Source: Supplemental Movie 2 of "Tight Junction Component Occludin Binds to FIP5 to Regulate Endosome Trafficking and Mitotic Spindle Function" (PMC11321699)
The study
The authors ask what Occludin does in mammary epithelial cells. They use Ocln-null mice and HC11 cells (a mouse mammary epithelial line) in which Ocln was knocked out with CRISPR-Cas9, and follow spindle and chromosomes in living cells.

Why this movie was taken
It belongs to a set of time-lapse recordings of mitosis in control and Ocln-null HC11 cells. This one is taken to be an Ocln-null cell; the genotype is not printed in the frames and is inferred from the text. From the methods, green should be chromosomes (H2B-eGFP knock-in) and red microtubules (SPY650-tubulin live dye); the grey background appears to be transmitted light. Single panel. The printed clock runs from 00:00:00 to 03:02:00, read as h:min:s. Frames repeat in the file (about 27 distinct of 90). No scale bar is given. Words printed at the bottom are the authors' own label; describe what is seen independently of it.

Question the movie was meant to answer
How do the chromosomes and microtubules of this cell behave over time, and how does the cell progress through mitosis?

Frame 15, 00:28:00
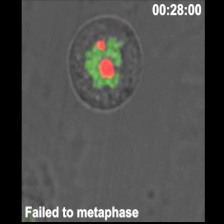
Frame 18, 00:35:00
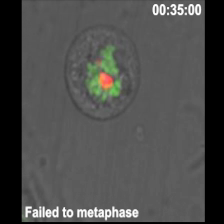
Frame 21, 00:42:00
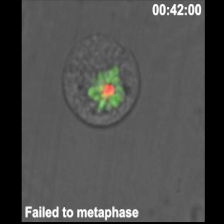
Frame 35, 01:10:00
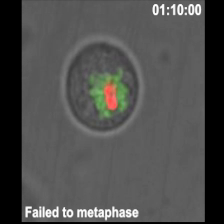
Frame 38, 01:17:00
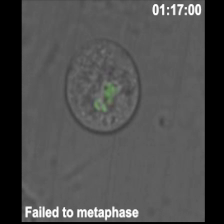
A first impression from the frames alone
An elongated or two-part array appears clearly only in the bright-edged focal plane, with a similar axis 42 minutes apart. Seen in frames: 00:28 and 01:10 share a bright cell edge. Both show tubulin drawn out along nearly the same line, close to the cell's long axis. From 00:35 to 01:03 the edge is dark and tubulin is mostly one compact spot, with a small side spot at 00:35 and 00:56. Inference: a short two-pole array with a stable axis may have been present throughout, partly outside the usual plane, so the single-pole appearance may largely come from sectioning. That would make the defect a short or tilted bipolar spindle that cannot align chromosomes, which is mechanistically different from a monopole.

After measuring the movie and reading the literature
Focus shifts make spindle pole number uncertain
In one cell thought to lack Occludin, two tubulin spots are seen in only two early frames and then one spot or one short rod, and because the focal plane clearly moves, the movie cannot show whether a second spindle pole was lost or merely hidden.

The tests that would settle this, z-planes or a centrosome marker, do not exist for the movie. My added test partly went against both the first reader and my earlier draft: the rod at 01:10 is not resolved into two foci. The signal dips only 8% in red along it, and red is clipped.

The cell rounds up, condenses its chromosomes and is never seen to form a plate. Two separate tubulin foci appear in two of seven frames between 00:28 and 01:10, namely 00:28 and 00:35. Then come four frames with one focus and the rod at 01:10. The shape changes the first reader saw are real. The explanation by one bright-edged plane is weaker. Rim brightness differs threefold between 00:28 and 01:10; the bright-edged frame at 00:21 has a different axis; and 00:35 shows two foci with a dark edge. The alignment with the cell's long axis very probably reflects a stretched picture, since the paper shows this cell as round.

Focus nevertheless matters. From 01:10 to 01:17 tubulin above threshold falls to zero and chromosome area from 1112 to 180 pixels. Chromosomes do not vanish, so the section moved. In Movie 1, the one testable null cell shows a single pole in one of seven frames and then divides with two. One focus in a frame is therefore not proof of one pole.

A stable second pole present throughout is not shown. In Movie 4 the rim stays bright in all 15 frames tested, yet there are several foci in 12 and one in 3, so focus number can change without a switch of edge. Spacing in the present cell falls from about 24 to 19 pixels before one focus remains. I read this as two foci coming together, viewed through a moving section, at about 40%. A stable hidden pair and a rocking spindle each get 20%. Tilt alone could also shorten the projection, and there are only two time points.

Fig 3 reports failure to reach metaphase and, in other cells, more spindle tilt. Fig S3 and Fig S6 do not address pole number. The separation of tilted bipolar from collapsed spindles, with early pole approach, is published for ATAT1-depleted cells, and Occludin's effect on spindle-pole shape is known. What is left is a caution about reading pole number from this recording, and a weak lead from one cell. Cause, mechanism and frequency are untested.

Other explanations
(a) Stable short or tilted two-pole array throughout, largely hidden by sectioning (first reader): 20%. For: section proven to move; Movie 1 control. Against: 01:10 rod not resolved into two foci; axis 55, about 17, 28, then 10 deg; spacing changes; two similar axes are weak evidence (chance agreement this close roughly 1 in 10 to 15).
(b) Unstable, rocking two-pole spindle, second pole entering and leaving the section: 20%. For: same control, changing axis and spacing. Against: four consecutive one-focus frames with almost constant rim.
(c) Several or fragmented poles: 10%. For: Movie 4 null cell has up to 4 foci. Against: never more than 2 here.
(d) Optical only, blur and clipping: 10%. For: rod dip is only 8% in red, clipped. Against: blur should be round, the rod is 25 x 14 px; 00:28 foci are fully separated.
The best explanation plus these sum to 100%.

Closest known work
Nearest: PMC8394630 (opened). ATAT1 depletion in LLCPK1 epithelial cells: centrosomes separate, approach after nuclear envelope breakdown, spindles become monopolar; two gamma-tubulin dots in different planes ('tilted bipolar') or the same plane ('monopolar focused'). Same: this very distinction and pole approach. Differs: other gene, Z-stacks, pole marker, many cells.
PMC6890460 (opened): OCLN loss gives prolonged M-phase, rounded NuMA poles and short astral microtubules; no hidden or collapsing pole in passages read.
PMC11321699 (source, opened): tilt and failed metaphase, in separate cells.
PMC4198083 (abstract only): CENP-W loss fragments bipolar spindles.
Left as new: only a possible early approach of two tubulin foci in one Ocln-null cell.

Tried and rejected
My own first claim of two foci about 9 px apart at 01:10 and of late two-peaked arrays: withdrawn after the dip test.
Rim as a measure of plane: Spearman 0.79 with tubulin, but 00:49 and 01:17 share index -6 with 144 and 0 tubulin pixels, so it does not fix the plane.
First ellipse fits failed in early and late frames, redone; the 00:35 centre remains poor, so no cell-relative angle is used.
Bleaching at 01:17: rejected, tubulin returns by 02:34 and chromosomes fade in the same step.
Control cell of Movie 1 loses its poles only in anaphase, so it gives no one-pole control.

